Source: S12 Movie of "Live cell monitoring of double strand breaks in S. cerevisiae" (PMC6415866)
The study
The authors use fluorescently tagged repair and checkpoint proteins in living budding yeast to follow where double-strand breaks (DSBs) are in the nucleus, and test which factors influence how several breaks in one cell are arranged.

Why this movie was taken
It is one of a set of time-lapses of strain VE290, otherwise wild type for repair (RAD52 present), which carries three cleavage sites for HO endonuclease on three different chromosomes (2, 3 and 6). HO was switched on with galactose 3 h before filming. Green is Ddc2-GFP, a checkpoint protein (yeast ATRIP homologue) that binds near DSBs and marks them as foci; whether the tag here is the standard or monomeric GFP is not stated in the caption. Single green channel, one small field, spinning disk confocal; z-stacks spaced 0.5 µm, probably shown as maximum projections. The printed clock (read as min:s) runs from 00:00 to 09:50 over 60 frames, about 10 s apart. Scale bar 5 µm.

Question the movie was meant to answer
How do the number and position of Ddc2-GFP foci in a cell behave over about ten minutes?

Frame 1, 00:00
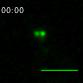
This is one budding yeast nucleus, about 2 µm across in this species, holding up to three HO-made breaks on chromosomes 2, 3 and 6. After HO cuts, nucleases resect the ends, RPA coats the exposed single strands, and Ddc2 docks on RPA, bringing its kinase partner Mec1 (yeast ATR). Each Ddc2-GFP focus is therefore many molecules gathered on resected DNA, the platform that starts the checkpoint and normally holds the cell before anaphase. Chromatin moves constantly, so breaks on separate chromosomes can meet. The movie asks whether they stay apart, collide briefly or cluster stably while Rad52 is available.

After three hours in galactose, this cell has already cut and resected, because Ddc2 is concentrated in two foci about 0.8 µm apart, close enough to share one nucleus, though its outline is not visible. Two foci for three possible breaks suggests that two breaks share a focus, perhaps the brighter one. Alternatively, one site may be uncut, not yet resected enough or repaired, or two breaks may overlap in projection. Brightness alone cannot decide, since it also rises with resection length. The faint haze around the foci is probably unbound nuclear Ddc2 plus blur. A single frame cannot show whether this arrangement lasts.

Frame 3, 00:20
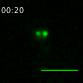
The two Ddc2 platforms stay separate and keep shifting, as expected for broken chromosomes jostling in a crowded nucleus. Their spacing widens slightly, from about 0.8 to 0.95 µm, and the dim gap between them becomes clearer, with no sign of a bridge pulling them together. Both foci shift the same way, the brighter one by about 0.3 µm and the other by about half that. The shared part is probably movement of the whole nucleus or cell. The difference could be local chromatin motion, but nuclear rotation could also change the projected distance, and the change is small.

Neither focus splits and no third appears, and the brighter one stays brighter. Any breaks sharing a focus have therefore not visibly come apart in 20 s, although this is too short to establish stable clustering. Ddc2 persists at both sites, consistent with resected DNA continuing to hold the checkpoint platform.

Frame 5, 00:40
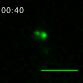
The two break sites remain separate Ddc2 platforms but now move differently, as expected if each damaged chromosome is jostled locally. The brighter focus shifts nearly 0.3 µm while the other moves about half as far, so the line joining them tilts by roughly 15°. A drift of the whole cell would have carried both equally. Nuclear rotation could still contribute. Their spacing dips to about 0.85 µm at 00:30 and is back at 0.9 µm or slightly more by 00:40, so the wider separation reached at 00:20 holds, with some jitter around it.

The brighter focus develops a faint lobe at 00:30, then looks broad and round again by 00:40. Two breaks sharing this focus might have loosened briefly, but movement while the stack was being collected, or compression, could give the same shape, so this is not a clear third focus. The dimmer focus loses roughly a third of its peak signal and flattens, perhaps by shifting in depth; 10 s of dimming does not establish Ddc2 release or repair.

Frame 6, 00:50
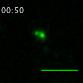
The two Ddc2 platforms come closer without merging. The brighter break site moves about 0.2 µm toward its dimmer neighbour, which barely shifts, and their spacing falls to roughly 0.8 µm. Unequal movement again fits local chromatin jostling, although nuclear rotation could also shorten the projected distance.

The gap between them now fills with Ddc2 signal, while two separate peaks remain. Spacing alone does not explain this, because the foci were about as close at 00:00. The brighter focus has also lost its round shape and stretches along the line joining the pair. Possibly a third break held in that focus has swung toward the other site, or resected chromatin carrying Ddc2 is extended between them. Movement during stack collection or blur from compression could look the same, so I would call this a close approach, not clustering. The dimmer focus has not faded further and looks more compact, which argues against steady Ddc2 loss or repair there.

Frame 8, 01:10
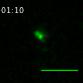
The two Ddc2 platforms draw closer still, in the range where resected chromosomes could meet, but they have not merged. The brighter break site moves about 0.25 µm while its neighbour shifts about 0.1 µm, so their spacing falls from about 0.8 to 0.6 µm and the line joining them tilts by some 20°. The approach is complete by 01:00, when the dimmer focus is little more than a shoulder on the brighter one; most of the tilt follows by 01:10, when two lobes can be told apart again. That fits a close encounter by local chromatin jostling, though nuclear rotation could produce both the tilt and the shorter projected distance.

The Ddc2 signal between them persists, but at this spacing blur alone could supply it, so it is weak evidence for a physical link. The brighter focus keeps its peak signal through the encounter, so there is no sign that Ddc2 leaves the resected DNA. No separate third focus emerges, so the suggestion of a third break swinging across gains no support.

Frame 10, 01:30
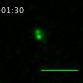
The two Ddc2 platforms part slightly without having merged, so the encounter near 01:00 now looks like a brief close pass rather than the start of clustering. Their spacing rises from about 0.6 to 0.7 µm by 01:20 and holds to 01:30, while the line joining them keeps turning, by about 35° in all. Both break sites move about 0.25 µm, roughly at right angles to each other, which turns the line between them and also carries the pair a little way. Nuclear rotation with some drift would explain that, although independent chromatin jostling or two loosely tethered sites could do the same.

Both foci keep their Ddc2 within the frame-to-frame flicker, so the checkpoint platforms persist on both sites. Ddc2 signal still fills the gap, but blur can account for it at this spacing. No third focus appears, so any breaks sharing a platform remain together.

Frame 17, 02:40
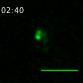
The two Ddc2 platforms now keep company rather than passing once: they close to roughly 0.5 µm by 01:40, stay about that close until 02:30, and reach about 0.65 µm again at 02:40. The "brief close pass" at 01:00 is therefore better read as the first of repeated approaches. At 01:40 and 02:30 the pair almost blends into one elongated body, but two equally bright peaks stand out between these, most clearly at 02:20, and two return at 02:40, so lasting fusion is not shown. Probably the break sites are confined to one small region or loosely tethered, though overlap in depth could also shorten the projected spacing.

The largest single turn comes between 02:10 and 02:20, when the two sites shift in opposite directions and the line joining them swings by 30° or more in 10 s. Overall it turns about 25-30°, with small reversals around 02:10 and 02:40. Nuclear rotation or the sites moving around each other could do this.

The dimmer focus looks weak beside the brighter one at 02:40, but a single frame cannot show Ddc2 loss. Faint haze beside the pair is probably unbound nuclear Ddc2; it does not condense into a third bright focus.

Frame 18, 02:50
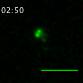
The two Ddc2 platforms draw together again without fusing, which fits break sites confined to a shared small region or loosely tethered. Their spacing falls from about 0.7 to 0.6 µm, mostly because the brighter site moves nearly 0.3 µm while its neighbour shifts about 0.1 µm. The line joining them also tilts by 10-15°, so nuclear rotation could contribute, and Ddc2 signal between the peaks could still be blur.

The dimmer focus recovers, so its weakness at 02:40 was not lasting Ddc2 release or completed repair. Ddc2 loading within 10 s is possible, but a change in depth or compression is likelier. The two foci now nearly match in brightness, which weakens the early idea that the brighter one holds two breaks: their relative intensity is too variable to count breaks. A very faint patch remains beside the pair, too weak and unstable to call a third focus.

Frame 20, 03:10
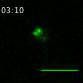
The two Ddc2 platforms stay apart but close, one site swinging around the other, which fits break sites held within a small shared region or joined by a loose tether. One site moves almost 0.4 µm, more than half of it by 03:00, while its neighbour shifts less than 0.1 µm. The line between them turns roughly 35°, yet their spacing stays near 0.6 µm. Nuclear rotation remains possible, but would need a pivot close to the nearly still site or an offsetting drift of the nucleus.

The moving site is brighter at 03:00 and its neighbour by 03:10. A swap this fast probably reflects depth or image quality rather than Ddc2 exchange, and again rules out counting breaks by brightness.

The faint patch, earlier called unstable, recurs about 1 µm away on the same side of the pair. It is probably unbound Ddc2 in the rest of the nucleus; a weakly loaded third break is possible, but it has no distinct peak.

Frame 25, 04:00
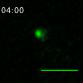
The two break sites now share one Ddc2 focus, their longest spell together so far. Two peaks at 03:10 become one by 03:20, and no second bright peak returns through 04:00, at least 40 s. The joining is less abrupt than that sounds: the focus is still elongated at 03:20 and again at 03:40, as if two sites about 0.4 µm apart were unresolved within it, and it is rounder at 03:30 and 04:00. It forms between the two former positions and moves only about 0.2 µm. It is also broader than either focus was at the start and holds about as much Ddc2 signal as the two together, which fits sites coming together better than loss of Ddc2 from one of them. Two sites stacked in depth, or a few tenths of a micrometre apart sideways, would look the same, so contact is not proven.

What would hold them is unknown. Repair proteins could bridge the resected ends, but in this study's rad52Δ cells Ddc2 foci also come together, so Rad52 need not be the cause.

The dim Ddc2 beside the focus forms a weak peak from 03:20 to 03:50, about 1-1.3 µm away and roughly a third as bright, then fades by 04:00. Its place shifts and compression distorts it, so unbound nuclear Ddc2 remains likelier than a third, weakly loaded break, but the break is not excluded.

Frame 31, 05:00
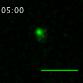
The two break sites stay together in one Ddc2 focus, now for at least 100 s since 03:20, whereas the earlier blends opened into two peaks again within 10-20 s. This strengthens the case for clustering. Chance stacking in depth is less likely to last so long, because the pair had been turning by 20-45° within 10-30 s, but projection still cannot exclude it. The focus barely moves until 04:30, then drifts about 0.2 µm by 05:00. Its steps are smaller than most of the brighter site's before the merger, but much like those of the dimmer site, so this does not show that joining constrains the chromosomes.

A weak shoulder appears beside the focus at 04:20-04:30, moves out to its edge by 04:40 and is largely gone by 04:50. It is only about a quarter as bright as the focus and about 0.8 µm away, so it is probably part of the haze rather than one of the joined sites loosening. The haze also shows a small dim peak at 04:10-04:20, 1.2-1.3 µm from the focus, and never builds a bright one. Unbound nuclear Ddc2 remains the likeliest source. Persistent Ddc2 argues that resected DNA remains and the checkpoint platform is still in place.

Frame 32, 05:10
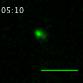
The two break sites still share a single Ddc2 focus, now for at least 110 s since 03:20, so the clustering reading holds without becoming proof of contact. The focus shifts about 0.2 µm in this 10 s, mainly back toward its haze-bearing side. That is as far as it drifted in the 30 s up to 05:00, so the shared site is still mobile. Chromatin jostling or a small movement of the whole nucleus would explain the step equally well.

The focus keeps its size and its nearly round core, and no second peak emerges, so nothing suggests that the joined sites are coming apart. The dim signal at its edge looks a bit more gathered, yet remains too weak to call a third break. The focus keeps its brightness, so nothing suggests Ddc2 is leaving the resected DNA.

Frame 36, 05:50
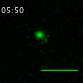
The two break sites remain together in one Ddc2 focus, now for at least 150 s since 03:20, far longer than any earlier blend. The focus drifts about 0.2 µm, mostly by 05:40, then stays nearly still. Its outline flickers between nearly round and slightly oval and never splits, as expected if the broken chromosomes move as one unit. Proteins gathered on the resected ends might hold them together, and stacking in depth remains a weaker alternative. Rad52 is not imaged here, and Ddc2 foci also come together in this study's cells without it, so it need not be the bridge. The focus stays bright, so the checkpoint platform persists on resected DNA.

The dim Ddc2 beside it keeps rearranging: a forked haze at 05:20, little more than a bulge at 05:30, then a short tail at 05:40-05:50 ending in a speck about 1 µm from the focus. A similar tail appeared near 04:10, so a weakly loaded third break or an extended strand of damaged chromatin stays possible. Its changing shape still favours unbound nuclear Ddc2, with compression distorting so faint a signal.

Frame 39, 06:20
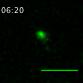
The two break sites still share one Ddc2 focus, now for about three minutes since 03:20, with no second bright peak in any frame. That is roughly as long as the two-focus phase before it, so lasting association looks more likely than chance stacking in depth, though contact is still unproven. The focus wanders only about 0.2 µm, slow enough for a joined pair of damaged chromosomes or for slight drift of the nucleus.

The focus is a little rounder at 06:00 and slightly elongated toward its haze-bearing side at 06:10-06:20. The joined sites may be loosening or turning to lie more side by side, but the lengthening is no greater than at 05:50 and blends with the haze. The speck seen at 05:50 becomes a shoulder by 06:00, and a fainter one returns at 06:20 in nearly the same place relative to the focus, about 1 µm away. Recurrence there keeps a third, weakly loaded break possible, although the signal is too faint and too distorted by compression to tell it from unbound nuclear Ddc2. The focus stays bright, so resected DNA probably still holds the checkpoint platform.

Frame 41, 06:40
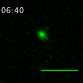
The two break sites still share one Ddc2 focus, now for 200 s since 03:20, so the one-focus state has lasted as long as the two-focus phase before it. The focus hardly moves until 06:30, then shifts only 0.1-0.15 µm by 06:40, small enough for chromatin jostling or slight drift of the nucleus. It is more compact at 06:30 and slightly drawn out again toward its haze-bearing side at 06:40, with no second peak. This to-and-fro gives no support to the idea, raised at 06:20, that the joined sites were loosening. Clustering remains the likelier reading, although projection still hides any separation in depth.

The dim Ddc2 beside the focus shrinks to little more than a blunt corner on its edge. A stable third break should have kept a distinct position, so shifting unbound nuclear Ddc2 still fits better. The main focus stays bright, with no sign of net Ddc2 loss from resected DNA.

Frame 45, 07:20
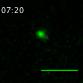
The two break sites still share one bright Ddc2 focus, now for four minutes since 03:20, so the one-focus state has outlasted the two-focus phase that came before it. Lasting clustering remains the likelier reading, without proof of contact in depth. The focus drifts only about 0.2 µm over these 40 s, away from its haze-bearing side, as slow chromatin motion or slight drift of the nucleus would produce. It lengthens toward the haze at 07:00 and is rounder again by 07:10, so the joined sites show no sign of coming apart.

The dim Ddc2 beside it is steadier than before: from 06:50 to 07:10 it forms a weak peak on the same side, about 0.95 µm from the focus and a quarter to a third as bright, which merges back into the edge by 07:20. Three frames in one place weaken my 06:40 argument against a third, weakly loaded break. Compression distorts so faint a signal, however, and unbound nuclear Ddc2 remains possible. The main focus keeps its brightness, consistent with the checkpoint platform persisting on resected DNA.

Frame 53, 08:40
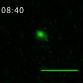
The two break sites remain in one Ddc2 focus, now for 320 s since 03:20, and the focus goes nowhere on balance. It drifts about 0.1 µm by 07:50, jumps back nearly 0.2 µm by 08:00, and ends within 0.1 µm of where it started, having roamed over about 0.2 µm in these 80 s. That is at the quiet end of its range since the merger but not unusual, so it gives no clear evidence that joining has newly constrained the damaged chromosomes. A quiet nucleus would look the same. Small changes in outline never produce a second bright peak, so the pair shows no sign of separating.

The dim Ddc2 is less steady than I suggested at 07:20: its tail nearly vanishes at 07:30, a weak peak shows about 1.1 µm away at 07:50, a tail returns clearly by 08:10, then it shortens to a faint corner. That favours unbound nuclear Ddc2 over a third break again. The main focus keeps roughly its brightness, so nothing here suggests that repair is complete or the checkpoint platform is being dismantled.

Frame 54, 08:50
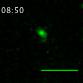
The two break sites still share one Ddc2 focus, now for 330 s since 03:20, and it takes one of its larger steps, more than 0.2 µm in 10 s. That is about as far as it roamed during the whole of the previous 80 s, and similar to its steps at 05:10 and 08:00, so the shared site remains mobile. Either the joined sites were jostled together or the whole nucleus or cell shifted; a single focus cannot separate these.

The focus also becomes a somewhat longer oval, drawn out toward its haze-bearing side and the opposite side, with one central peak. The paired sites may have turned to lie side by side or loosened slightly, but movement while the stack was collected would give the same shape, and earlier stretching reversed within 10-20 s. The peak stays bright, so Ddc2 has not visibly left the resected DNA. Dim Ddc2 remains beside it as a faint patch about 1 µm away, with only a weak peak that does not establish a third break.

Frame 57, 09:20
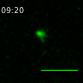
The two break sites still share one Ddc2 focus, now for six minutes since 03:20, and the oval shape at 08:50 did not lead to separation. The focus stays oval through 09:20, about 1.4 times as long as wide, with its peak off centre at 09:10, and never shows a second bright peak. The joined sites may be turning or flexing around each other, though movement during stack collection could do the same. The peak stays put to 09:00, then shifts more than 0.25 µm by 09:20, partly because signal redistributes within the focus, so this need not be movement of the whole pair.

The dim Ddc2 beside it stands out as a small separate peak at 09:00 and 09:10, following the weaker one at 08:50, about 0.9 µm from the main peak, and is drawn into a tail by 09:20. At 09:00 it reaches more than a third of the focus's brightness, the strongest it has been. That makes a third, weakly loaded break somewhat more plausible than my 08:40 note allowed, but it lasts only a few frames and shifts about 0.2 µm within 10 s, so unbound nuclear Ddc2 remains possible. The bright focus persists, so resected DNA probably still holds the checkpoint platform.

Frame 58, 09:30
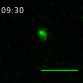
The two break sites still share one Ddc2 focus, now for 370 s since 03:20, and the stretching seen at 09:20 has again failed to become a separation. The bright core moves about 0.25 µm and its far edge follows by a similar amount, so most of the focus seems to have been displaced, unlike the partial redistribution suspected at 09:20. Chromatin jostling that carries the joined sites together, or a small shift of the nucleus, would both do this.

The speck of dim Ddc2 beside the focus is no longer distinct: its signal spreads into a broad skirt joined to the core, without a second peak. This takes back some of the support I gave a third, weakly loaded break at 09:20, and unbound nuclear Ddc2, reshaped by compression, again fits at least as well. The core stays bright, so the checkpoint platform probably persists on resected DNA.

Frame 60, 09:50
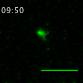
The two break sites end the movie still sharing one Ddc2 focus, 390 s after they joined at 03:20, with no second bright peak. The focus drifts only about 0.2 µm over these 20 s, in two small steps, and its core becomes a slightly longer oval. That is within its earlier flexing and fits chromatin jostling or slight drift of the nucleus. The dim Ddc2 beside it shrinks from a broad skirt to a short tail, then to a faint fork. Such rapid reshaping again favours unbound nuclear Ddc2 over a third break, with compression adding to it.

Over ten minutes, then, this cell went from two mobile foci that repeatedly approached and parted to one lasting focus. Lasting association of the two sites explains this best, although sites stacked in depth or a few tenths of a micrometre apart would look alike, and the number of breaks inside remains unknown. Nothing here identifies what holds them. Ddc2 foci also come together in this study's rad52Δ cells, in one for about five minutes, so a Rad52 bridge need not be involved. The focus stays bright, so the checkpoint platform probably persists; merging is not evidence of completed repair.

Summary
HO cuts up to three chromosomes in this yeast cell. Known from other work, nucleases resect the ends, RPA coats the single strands, and Ddc2 docks there with Mec1 kinase to start the checkpoint (PMC11630823). Ddc2-GFP foci therefore report resected breaks, and moving chromatin lets separate breaks meet.

At 00:00 the cell holds two Ddc2 foci about 0.8 µm apart. Until 03:10 they jostle and swing around each other, with a spacing of roughly 0.5 to 0.95 µm. They nearly blend around 01:00, 01:40 and 02:30, but two peaks return each time. By 03:20 they become one focus between their former positions, still elongated at 03:20 and 03:40, and no second bright peak returns through 09:50. The single focus drifts and flexes throughout, with no clearly still phase. It stays bright, so the checkpoint platform probably persists. Lasting association of the sites is the likeliest explanation. The movie does not show what holds them, and repair is not shown. This study's rad52Δ movies also show Ddc2 foci coming together and parting, and a later paper cites the study for breaks coalescing and dissociating independently of Rad52 (PMC7924958).

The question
In this cell, two Ddc2 foci approach and part repeatedly for about three minutes, then become one that lasts at least 390 s. Two foci are clear at 00:00 and 01:30, the change falls between 03:10 and 03:20, and one focus is seen at 05:00, 07:20 and 09:50. The single focus stays mobile, moving up to nearly 0.3 µm in 10 s.

The movie answers the question partly. It shows the number and projected position of bright foci well, but cannot resolve sites closer than about 0.4 µm, contact in depth, how many breaks each focus holds, or movement relative to the nucleus. One cell cannot show how common this is.

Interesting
1. The two foci swing around each other before merging, most clearly at 02:10-02:20, by 30° or more in 10 s, and again at 02:50-03:10. The sites may be loosely tethered or share a confined region, though nuclear rotation could contribute. Confidence is low to moderate. Three-dimensional tracking of tagged break sites with a nuclear pore marker would test this.

2. The second peak is lost within 10 s and does not return, but the focus rounds up only over the next 40 s or so, so this may be gradual closing rather than sudden capture. The merged focus is broader than either starting focus and holds about as much signal as both, without a clearly higher peak. That fits two sites still slightly apart or at different depths, with display scaling as a caution. I am fairly sure two sites are inside, less sure that they touch. A Rad52 bridge is not required for foci to meet: in one rad52Δ cell a neighbour joins the brightest focus by 03:30 and it stays single to 08:30. GFP self-association is another possibility. Comparing monomeric GFP, with calibrated raw stacks, would help.

3. Dim Ddc2 lies repeatedly about 1 µm beside the focus, at times as a weak peak a quarter to a third as bright (03:20-03:50, 06:50-07:10, 08:50-09:10). It is probably unbound nuclear protein; a weakly loaded third break remains possible, and compression distorts its outline. Confidence is low. Labelling RPA and each cut site, and imaging uncut cells, would decide.

